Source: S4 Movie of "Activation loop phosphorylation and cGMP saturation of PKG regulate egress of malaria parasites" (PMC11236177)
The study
The authors replace the PKG of Plasmodium falciparum blood stages, grown in human red blood cells, with versions in which known phosphorylation sites are mutated, and test the effects on the kinase and on the parasite. Rapamycin (RAP) triggers the gene replacement.

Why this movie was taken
It examines single mutants of the kinase domain at single-cell level. Isolated schizonts of the RAP-treated line pkgS576A_S817A are filmed. Two alternative recombination events give two mutants in one culture: green is PKG with S576A fused to eGFP, red is PKG with S817A fused to mCherry. The single field overlays fluorescence on DIC. The methods give DIC images every 10 s for 30 min and fluorescence every 2 min, so colour may lag behind the DIC; whether this file follows that timing exactly is unsure. A small clock in seconds is printed top left. Whether untreated control cells are mixed in is not stated. Scale bar 10 µm.

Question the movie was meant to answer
Do schizonts expressing either mutant PKG egress from their red blood cells during the recording?

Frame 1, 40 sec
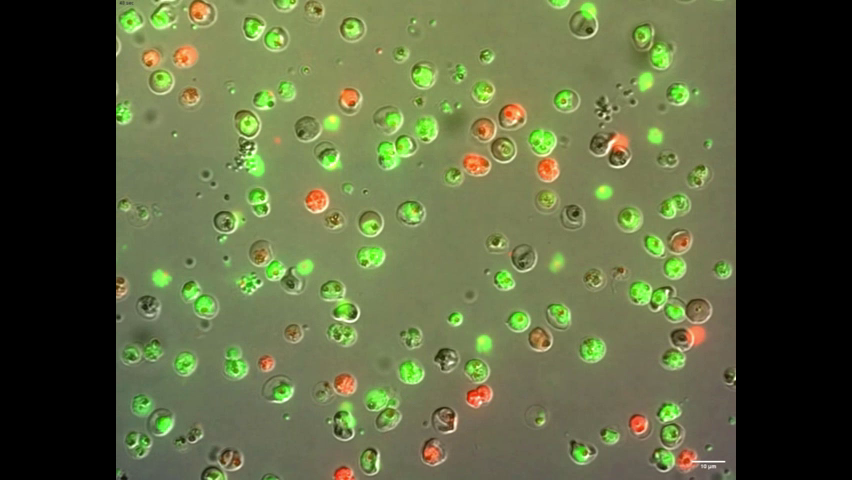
Each schizont is a red blood cell packed with daughter merozoites inside a parasitophorous vacuole, around a residual body of haemozoin, the dark pigment left from haemoglobin digestion. In other work, rising cGMP activates PKG, which drives discharge of the protease SUB1. The vacuole membrane then leaks and ruptures, and the red cell membrane becomes permeable and ruptures soon after, freeing merozoites to invade (PMC10325081). Without PKG activity, schizonts mature but stay trapped, so egress is a stringent readout of whether kinase lacking phosphorylatable S576 or S817 still works.

The recombined population is mixed: most labelled schizonts, roughly 80, express S576A-eGFP and about 20 express S817A-mCherry, so each cell largely reports its own genotype. Signal fills much of many parasites, showing that both fusion proteins accumulate, though not that they are active. Most schizonts remain enclosed, some lobed with visible merozoites and others compact within a clear rim of host cell. A few loose merozoite clusters are already free, so some egress preceded this first image, whose own clock reads 48 rather than zero. Their genotype is uncertain: several fluorescent patches lie beside cells or over empty medium, probably because cells moved or burst after the last fluorescence exposure. Pale or unlabelled cells may express little PKG fusion or be unrecombined.

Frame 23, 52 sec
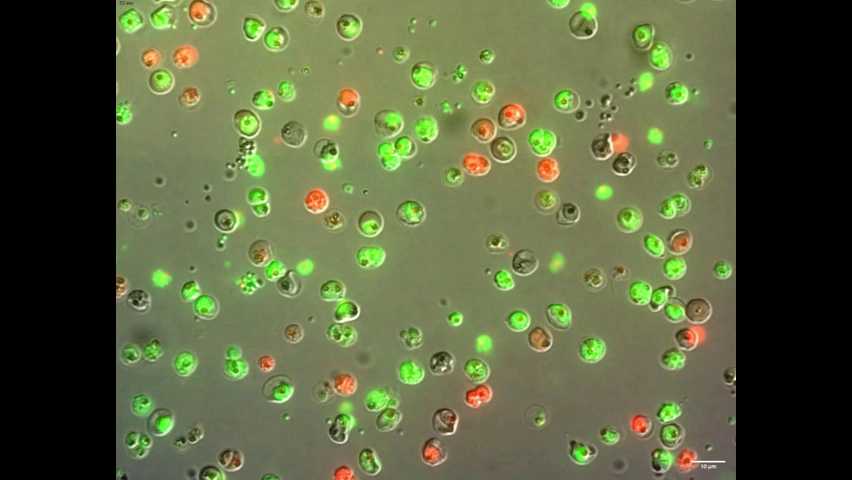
The clearest change is dispersal after egress. Near two S817A-mCherry-associated cells that are drifting apart, an already released merozoite cluster loosens into a scattered trail. Loss of contact between daughters and fluid motion probably both contribute; the parasites need not be swimming. The rupture itself is not visible here, and the merozoites carry no clear overlaid label, so this event cannot be assigned to either mutant. The loose cluster beside an S576A-eGFP patch stays mostly together.

Several pale, intact schizonts drift while nearby fluorescent patches remain fixed, which strengthens the earlier inference that fluorescence lags behind DIC. Some apparently unlabelled cells may therefore be expressing mutants that have moved from their recorded signal. One separated cluster does have S576A-eGFP in register with its merozoites, suggesting earlier egress of that mutant. Most labelled schizonts of both genotypes remain enclosed with no clear new rupture, but so short an interval cannot distinguish a PKG block from schizonts not yet ready.

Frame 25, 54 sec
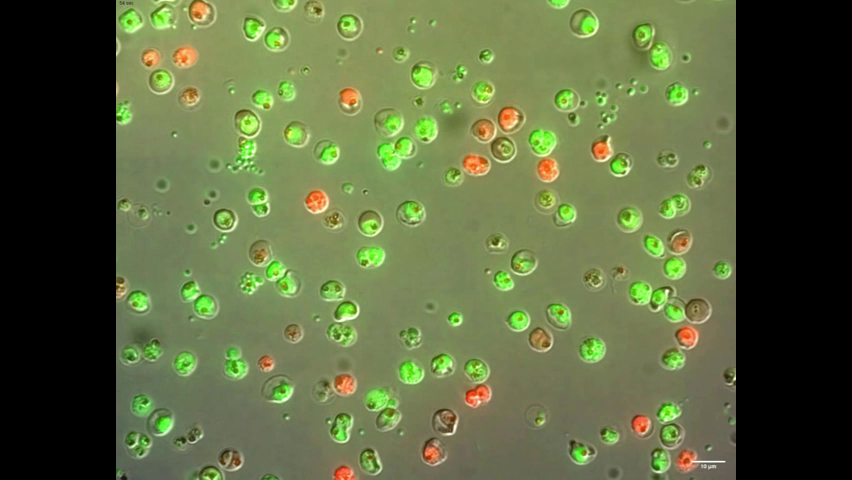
S576A-eGFP parasites can complete egress: the scattered merozoites now carry eGFP, both in the dispersing trail and in the loose cluster on the other side of the field, so these daughters came from schizonts expressing that mutant. PKG lacking phosphorylatable S576 therefore probably still drives enough of the pathway to open both the vacuole and the red cell, although neither rupture itself is seen here. The sudden labelling is a refreshed fluorescence exposure, not new PKG synthesis. Fluorescent patches over empty medium have disappeared, and many cells that looked pale now show eGFP, confirming that they were displaced from their old signal rather than unrecombined.

This corrects my last note: the dispersing merozoites can be assigned to S576A-eGFP, and only one of the two neighbouring schizonts is S817A-mCherry, the other being S576A-eGFP. Both displaced S817A-mCherry schizonts remain enclosed, and I see no clearly mCherry-labelled free merozoites. About 20 S817A schizonts are in view, but few schizonts of either genotype have opened yet, so this does not establish a block.

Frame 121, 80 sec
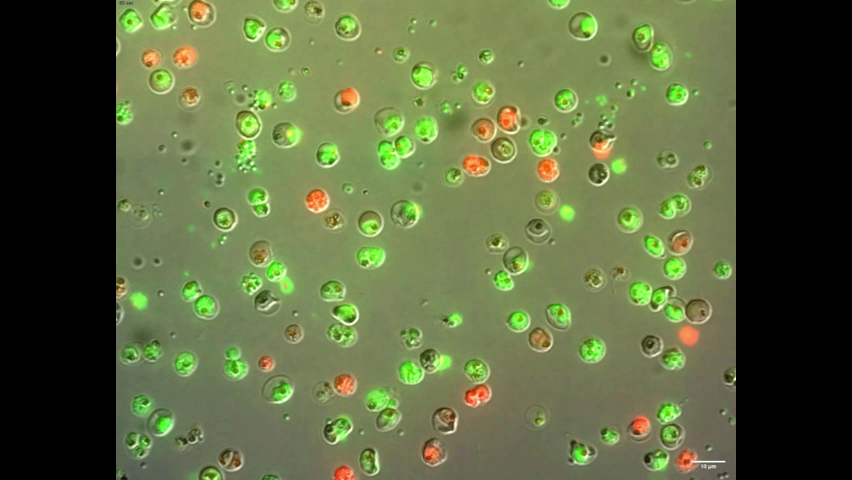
S576A-eGFP schizonts are now rupturing during the recording. Late in this interval, a compact labelled schizont above the ringed cell with the long-standing merozoite cluster bursts between one DIC image and the next and throws daughters several micrometres away, mostly to one side. It held eGFP in register before opening, so its genotype is more secure than for merozoites already free. Such abrupt scattering fits loss of the last host-cell barrier, probably with stored membrane tension driving daughters outward; the vacuole step is not resolved. PKG therefore probably signals adequately without a phosphorylatable S576.

At almost the same moment a much smaller eGFP-positive body near the middle of the field, only about 5 µm across, breaks into two or three pieces that stay together. It yields far fewer bodies than a full set of daughters, so lysis of a small or damaged parasite fits as well as egress, and I do not count it.

Most other schizonts stay closed. Several, including an S817A-mCherry schizont near the lower right, simply drift intact away from their outdated fluorescence, so the abandoned patches are not egress. I still see no S817A-mCherry rupture, but only one clear S576A rupture among about 80 is too few for comparison.

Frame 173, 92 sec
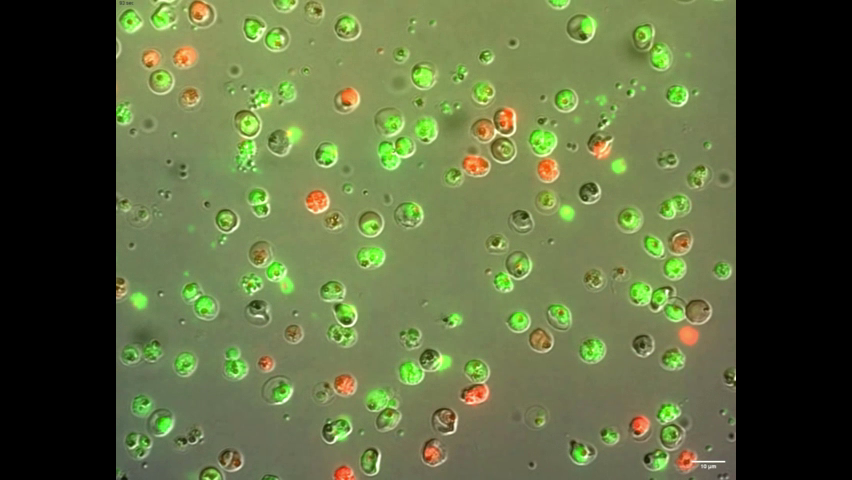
Egress pauses over these seconds: no additional schizont clearly ruptures, while those that opened earlier remain dispersed daughters. This is expected in a culture where each parasite reaches its own cGMP threshold, since schizonts isolated together still differ in maturity. It therefore says little about either mutation.

The largest changes come from intact schizonts carried by the medium. One near the S817A-mCherry group moves away from an S576A-eGFP patch and appears to turn, yet its pigment and daughters stay together inside a closed rim. Its neighbour drifts similarly, and the S817A-associated schizont toward the lower right moves farther from its old mCherry signal without opening. Small free parasites or debris drift too, so movement need not mean motility.

About 20 S817A-mCherry schizonts are visible, several lobed with daughters. All still appear enclosed, but so are nearly all S576A schizonts, and delay cannot yet be separated from immaturity or a PKG block.

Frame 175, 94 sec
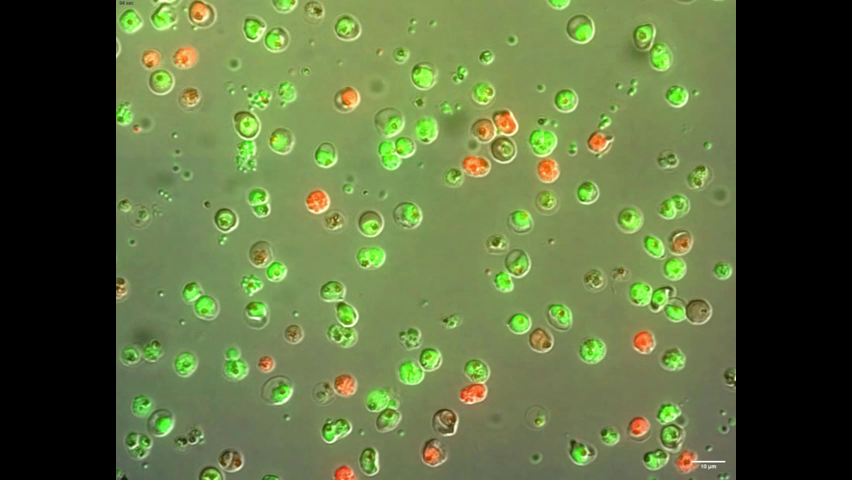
S576A-eGFP daughters are confirmed as products of the recent egress. With fluorescence refreshed, about 40 clock units after the last update, eGFP now sits on the individual dispersed merozoites of the schizont that burst above the ringed cell, so the fusion kinase leaves inside the daughters. The small body that broke up near the middle behaves differently: its eGFP has fallen by more than half and no labelled merozoites lie around it. Loss of the fusion protein by lysis is therefore more likely than release of healthy daughters. Several free merozoites beside the S817A-mCherry schizont with the projecting edge also carry eGFP, so they are not its progeny.

That S817A schizont still holds a compact mCherry-positive parasite, and the drifting one toward the lower right is also labelled and closed. The two pale schizonts near the S817A group are intact S576A-eGFP cells. I see no new rupture and no clearly mCherry-positive free merozoites. With only one clear S576A rupture recorded so far, the absence of S817A release does not yet suggest a difference between the mutants.

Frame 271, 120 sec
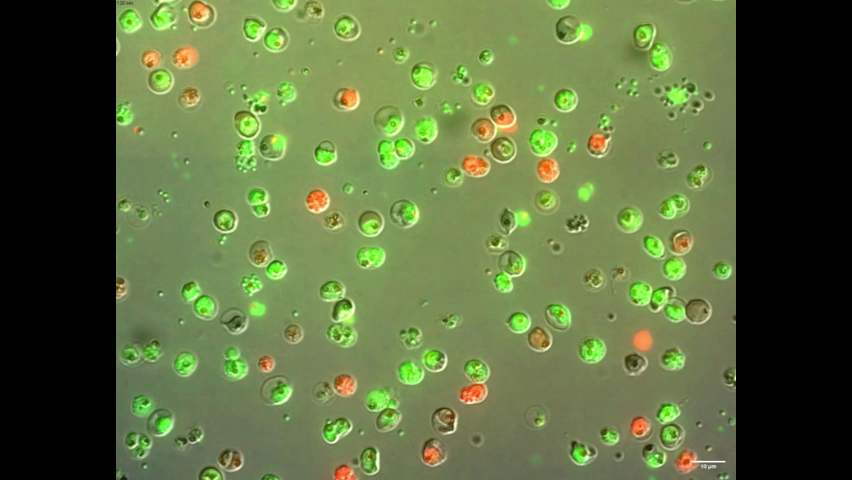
Two more S576A-eGFP schizonts complete egress, strengthening the case that PKG lacking phosphorylatable S576 still triggers the programme. Near the upper right, a compact schizont stays whole for most of the interval, then bursts between consecutive DIC images. It throws merozoites outward in a ring around its last recorded eGFP signal, as expected if a tense host membrane gives way. The second drifts off its eGFP signal, below the S817A group. Its daughters become distinct inside a rounded outline, and by the end the rim is gone, leaving a loose clump around the pigment. The earlier change probably reflects breakdown of the vacuole, though turning of the cell could also reveal daughters. The different scatter suggests that expulsion force or daughter adhesion varies between cells.

The S817A-mCherry schizont toward the lower right slides away from its signal but remains closed, and one in the upper group shifts intact. I still see no S817A egress, but three clear S576A ruptures among about 80 cells would predict at most one among the 20 or so S817A cells, so this absence is not yet informative.

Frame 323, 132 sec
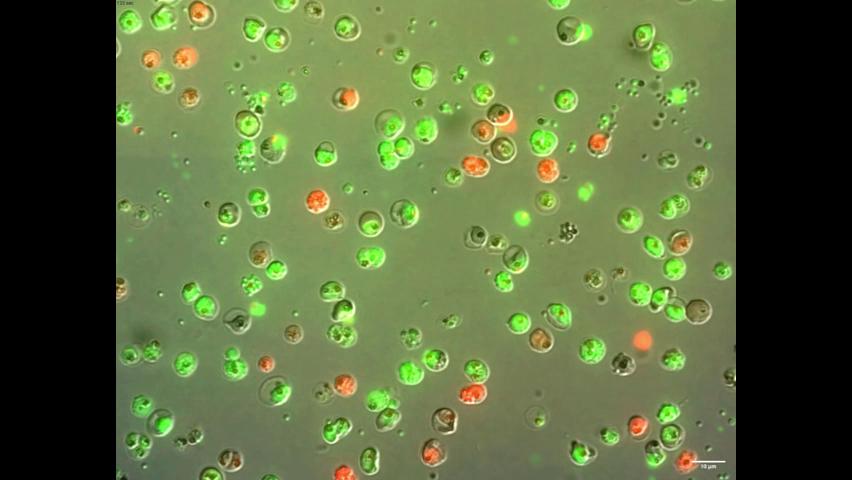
The red cell around another S576A-eGFP schizont, just below the S817A-mCherry pair at the upper left, loses its contents. It begins smooth and tightly rimmed, then before the middle of the interval the bright host rim collapses to a faint outline within about one DIC image, and granular daughters stand out beneath it. The rim depends on the dense, haemoglobin-filled cytoplasm, so its sudden loss most likely means that the host membrane has become leaky. In other work, that step follows vacuole rupture immediately (PMC10325081). Its daughters have not scattered, so completed egress is unproven. The S576A-eGFP daughters from the upper-right burst spread farther apart as their ring breaks up, probably through residual outflow and drift.

The drifting S817A-mCherry schizont at the lower right changes from a fairly smooth outline to a lumpy one, with daughters bulging at its surface. Turning could expose these lobes, and none detach, so this is not egress, though it deserves watching. An S576A-eGFP schizont near the middle travels several micrometres and turns from edge-on to face-on, still enclosed. S817A egress remains unseen.

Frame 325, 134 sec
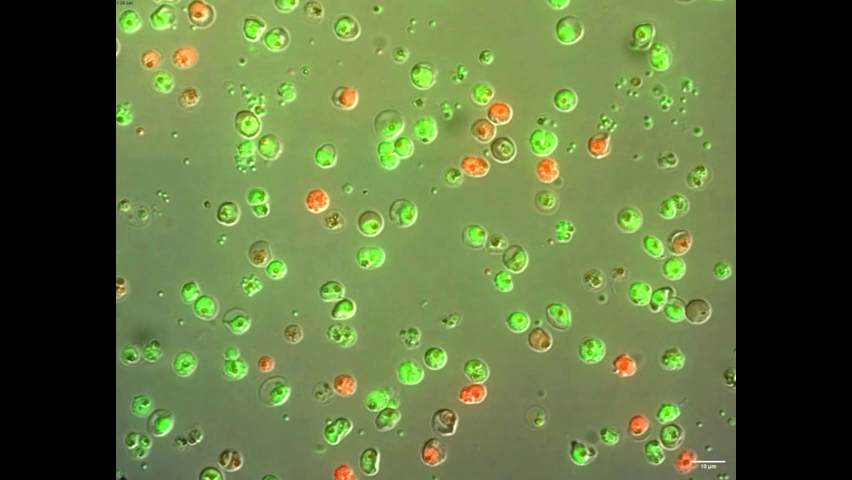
S576A-eGFP daughters leave the host cell still carrying the mutant kinase, which secures the genotype of both recent releases. The refreshed exposure puts eGFP on the separate merozoites of the loose clump near the middle and on the small groups scattered from the upper-right burst, where a dark pigment body is left behind. The fusion therefore stays with the parasites after both enclosing membranes are lost, as expected for a kinase inside the daughters. Several displaced pale schizonts regain eGFP in register and are still intact, so S576A parasites remain at different stages of readiness. The granular one below the upper-left S817A pair keeps its labelled daughters together, so its egress is still unproven.

The lumpy S817A schizont at the lower right is confirmed as mCherry-positive, with signal filling a compact, uneven body. Its daughters have not separated, and I see no mCherry-labelled merozoites around it or elsewhere. With S817A cells about four times scarcer and only three clear S576A ruptures recorded, this does not yet distinguish the genotypes.

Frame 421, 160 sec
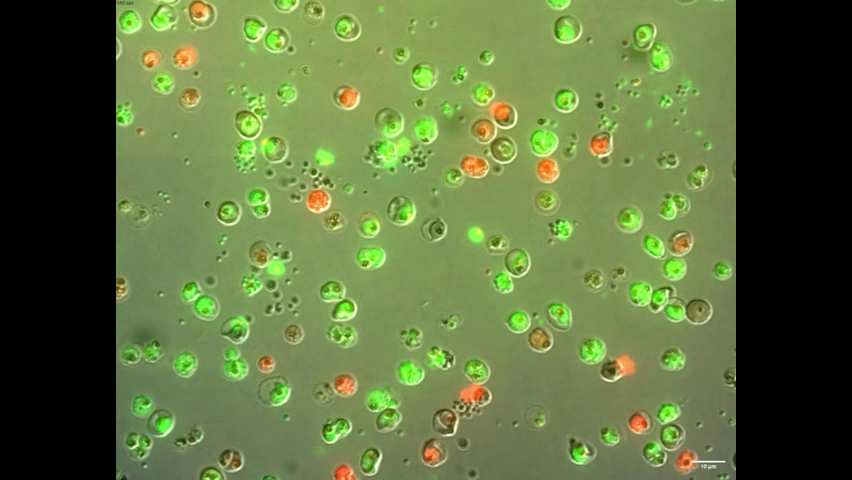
A wave of S576A-eGFP schizonts completes egress, and one S817A-mCherry schizont now probably does too. At least four labelled S576A parasites open within about 20 s: two in the crowded trio near the centre, one beside the round, lobed S817A cell, and one farther toward the lower left that throws daughters widely. A fifth opens just above the lower S817A group into a tight clump. Their daughters look unlabelled because the eGFP exposure predates rupture.

In the lower S817A group, an elongated mCherry body breaks into grains midway, then leaves a cluster of merozoites beside a rounded cell that stays closed. The adjacent S576A schizont is intact, so the daughters most likely carry S817A. That weakens my idea of a complete S817A block, though slower or rarer egress remains possible, and a refreshed exposure must confirm the genotype.

Left of centre, an S576A-infected red cell loses its sharp rim while its parasite stays compact, probably host-cell leakage without merozoite release. The lumpy S817A schizont drifts off its signal, still together.

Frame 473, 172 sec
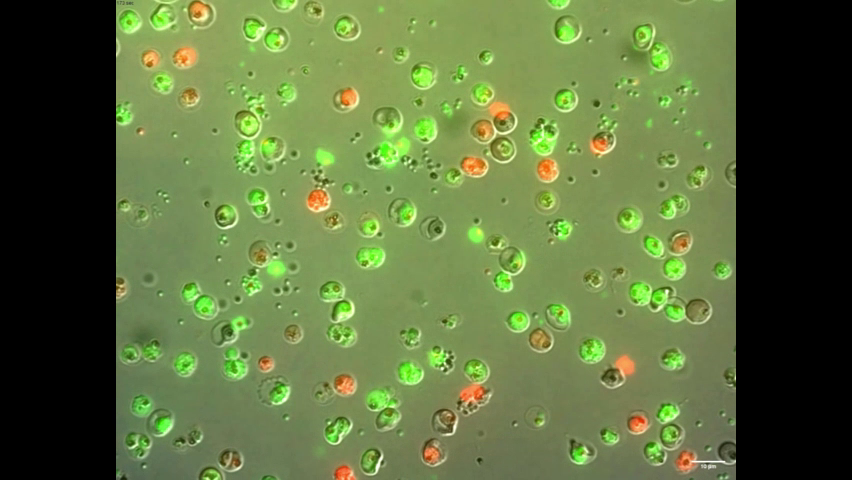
Another S576A-infected red cell opens, so the wave continues but slows. The large labelled cell directly above the round S817A-mCherry cell, right of the upper S817A group, stays whole until about midway, then loses its shared outline between consecutive DIC images and falls into three lobes. One lobe becomes a loose clump of distinct daughters; the other two keep rounded, fairly smooth outlines. The cell was probably infected by more than one parasite, and they did not all release together. This still adds to the evidence that S576A kinase can drive the pathway to host-cell opening. Daughters from the previous wave thin out by drift, though some remain clustered against the lobed, still closed S817A schizont.

Toward the lower left, a large S576A-infected red cell changes from a smooth rim to a beaded one while its parasite stays compact. The host membrane is probably vesiculating or crenating, so I do not count this as merozoite release.

S817A schizonts in the upper group and at the lower right slide off their mCherry signal but stay enclosed. The merozoites in the lower S817A group remain clumped, and without a refreshed exposure their S817A identity is still provisional. Beside them, the rounded cell's smooth rim turns uneven near the end, perhaps host membrane loss, but its parasite stays compact.

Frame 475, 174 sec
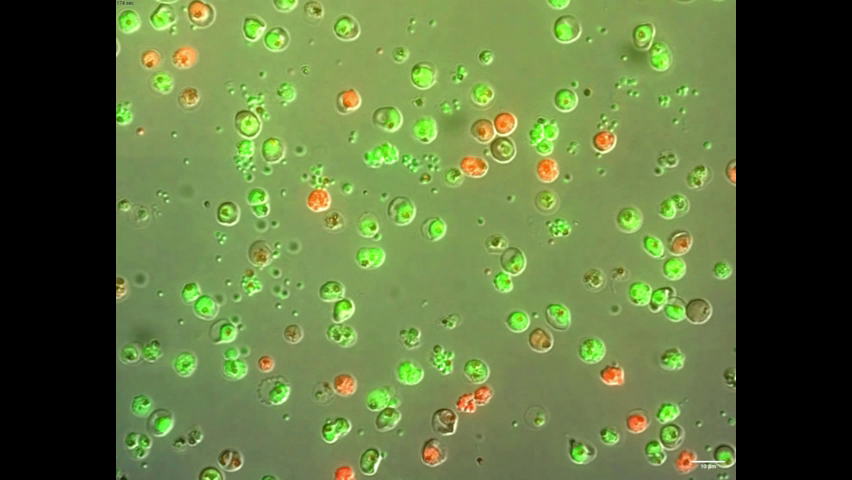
S817A-mCherry schizonts can egress too: the merozoite cluster in the lower S817A group now carries mCherry on its separate daughters, confirming the genotype I had assigned provisionally. PKG lacking phosphorylatable S817 can therefore probably still drive the pathway far enough to open both barriers, so a complete S817A block no longer fits. The rounded neighbour is also mCherry-positive; it has an uneven edge but keeps its daughters together, so I do not count it as released. The freed daughters stay clumped, perhaps from adhesion or weak expulsion.

The other recent releases were S576A. eGFP now marks the clumped and scattered daughters of the crowded central trio, the opened cell right of the upper S817A group including its two compact lobes, and the merozoites against the lobed S817A schizont, which remains intact. Several drifted schizonts regain their label while still enclosed, including the lumpy S817A cell at the lower right.

I see no new rupture between these two images. One confirmed S817A release against about nine S576A releases is not clearly out of proportion when S576A cells are about four times as common.

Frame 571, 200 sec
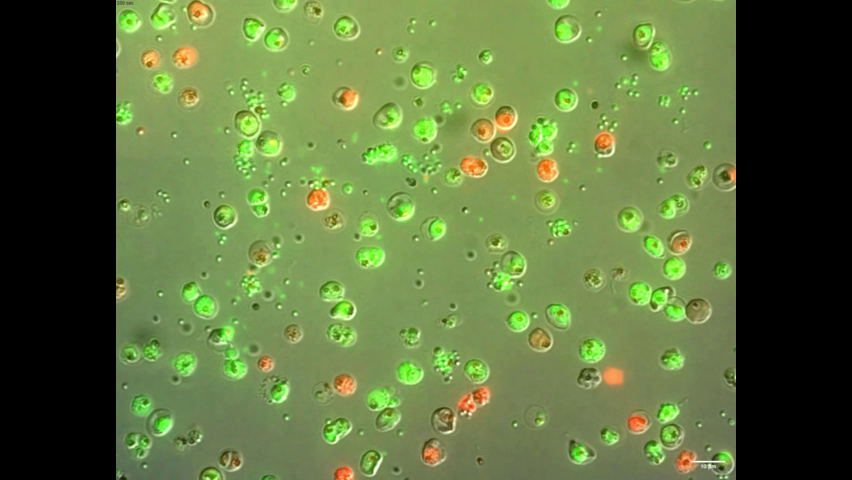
Another S576A-eGFP schizont completes egress, while no further S817A-mCherry schizont clearly does. The small S576A parasite below the larger ringed cell right of centre opens within the first third of the interval. Its daughters end up around the outdated eGFP signal and against the neighbouring cell, which stays closed, so the released parasites do not carry a sharp label yet.

The lumpy S817A schizont at the lower right slides completely off its mCherry patch. Its daughters are distinct in DIC but still held together, so it may be close to egress. Many lobed schizonts of both genotypes also remain closed, so its enclosure alone does not show a delay. Other S817A cells only shift or turn, and the confirmed S817A daughters remain loosely grouped.

Toward the lower left, the beaded rim of the S576A-infected red cell becomes a ring of separate-looking vesicles around a compact parasite. This favours host-membrane vesiculation over simple crenation, still without visible merozoite release.

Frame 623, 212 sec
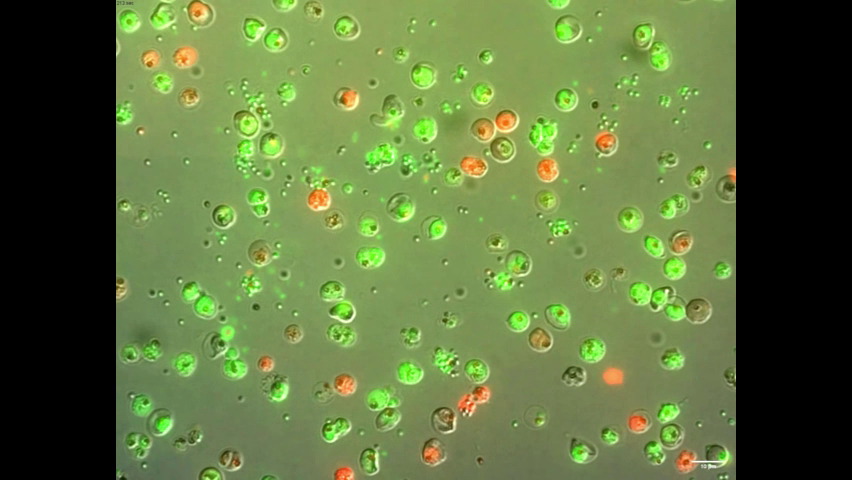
Egress pauses again: I see no schizont of either genotype that clearly bursts, as expected when asynchronous parasites reach their thresholds in waves. The most notable change is in a large S576A-eGFP cell just above the central daughter clumps, which goes from a smooth teardrop to a compact body with a thin curved flap within a few seconds. The flap is probably host membrane folding or opening at one side, but the cell is also shifting and could simply be turning. No daughters separate, so I do not count this as release. In the clump below it, S576A daughters already freed rearrange into a rounder, more open group, probably by drift and loosening adhesion.

The lumpy S817A-mCherry schizont at the lower right rolls farther from its old signal with its distinct daughters still held together inside a visible rim. Another S817A cell at the right edge slides off its signal intact. The S576A cell ringed by vesicles at the lower left also keeps its parasite compact.

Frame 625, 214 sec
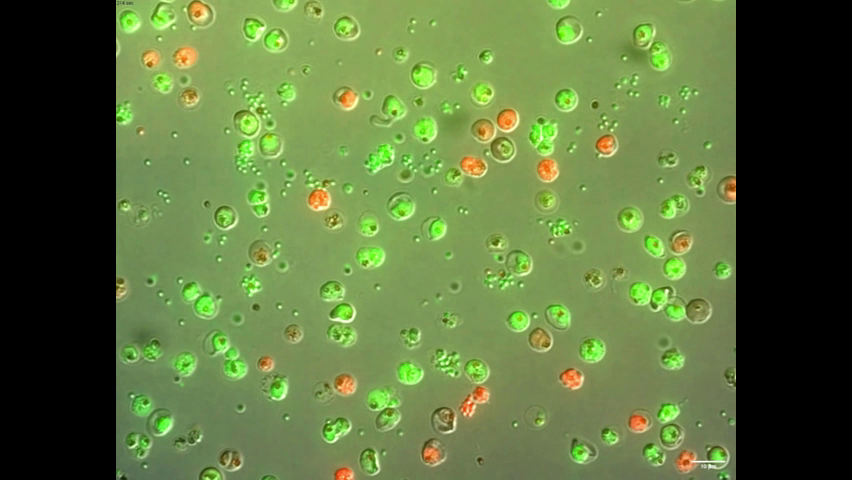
S576A-eGFP daughters from the small schizont that opened beside the large ringed cell, right of centre, now carry eGFP individually, confirming that release as S576A egress. They lie scattered around small pigment bodies, while the large S576A neighbour keeps its labelled parasite inside a closed host cell. In the loose clump farther below, eGFP likewise resolves onto separate merozoites, so the mutant kinase leaves with the daughters.

The S576A cell with the curved flap regains eGFP over its compact body, but the flap carries little or none. That favours folded or opened host membrane over escaping merozoites, and this parasite has still not egressed.

The lumpy S817A schizont at the lower right is again mCherry-positive, its daughters packed together, and the displaced cell at the right edge is also S817A and closed. The lower S817A group's freed daughters remain the only clearly mCherry-labelled release. I see no new rupture between these two images. One release among about 20 S817A schizonts, against about ten among some 80 S576A ones, is too few to tell slower or rarer S817A egress from chance.

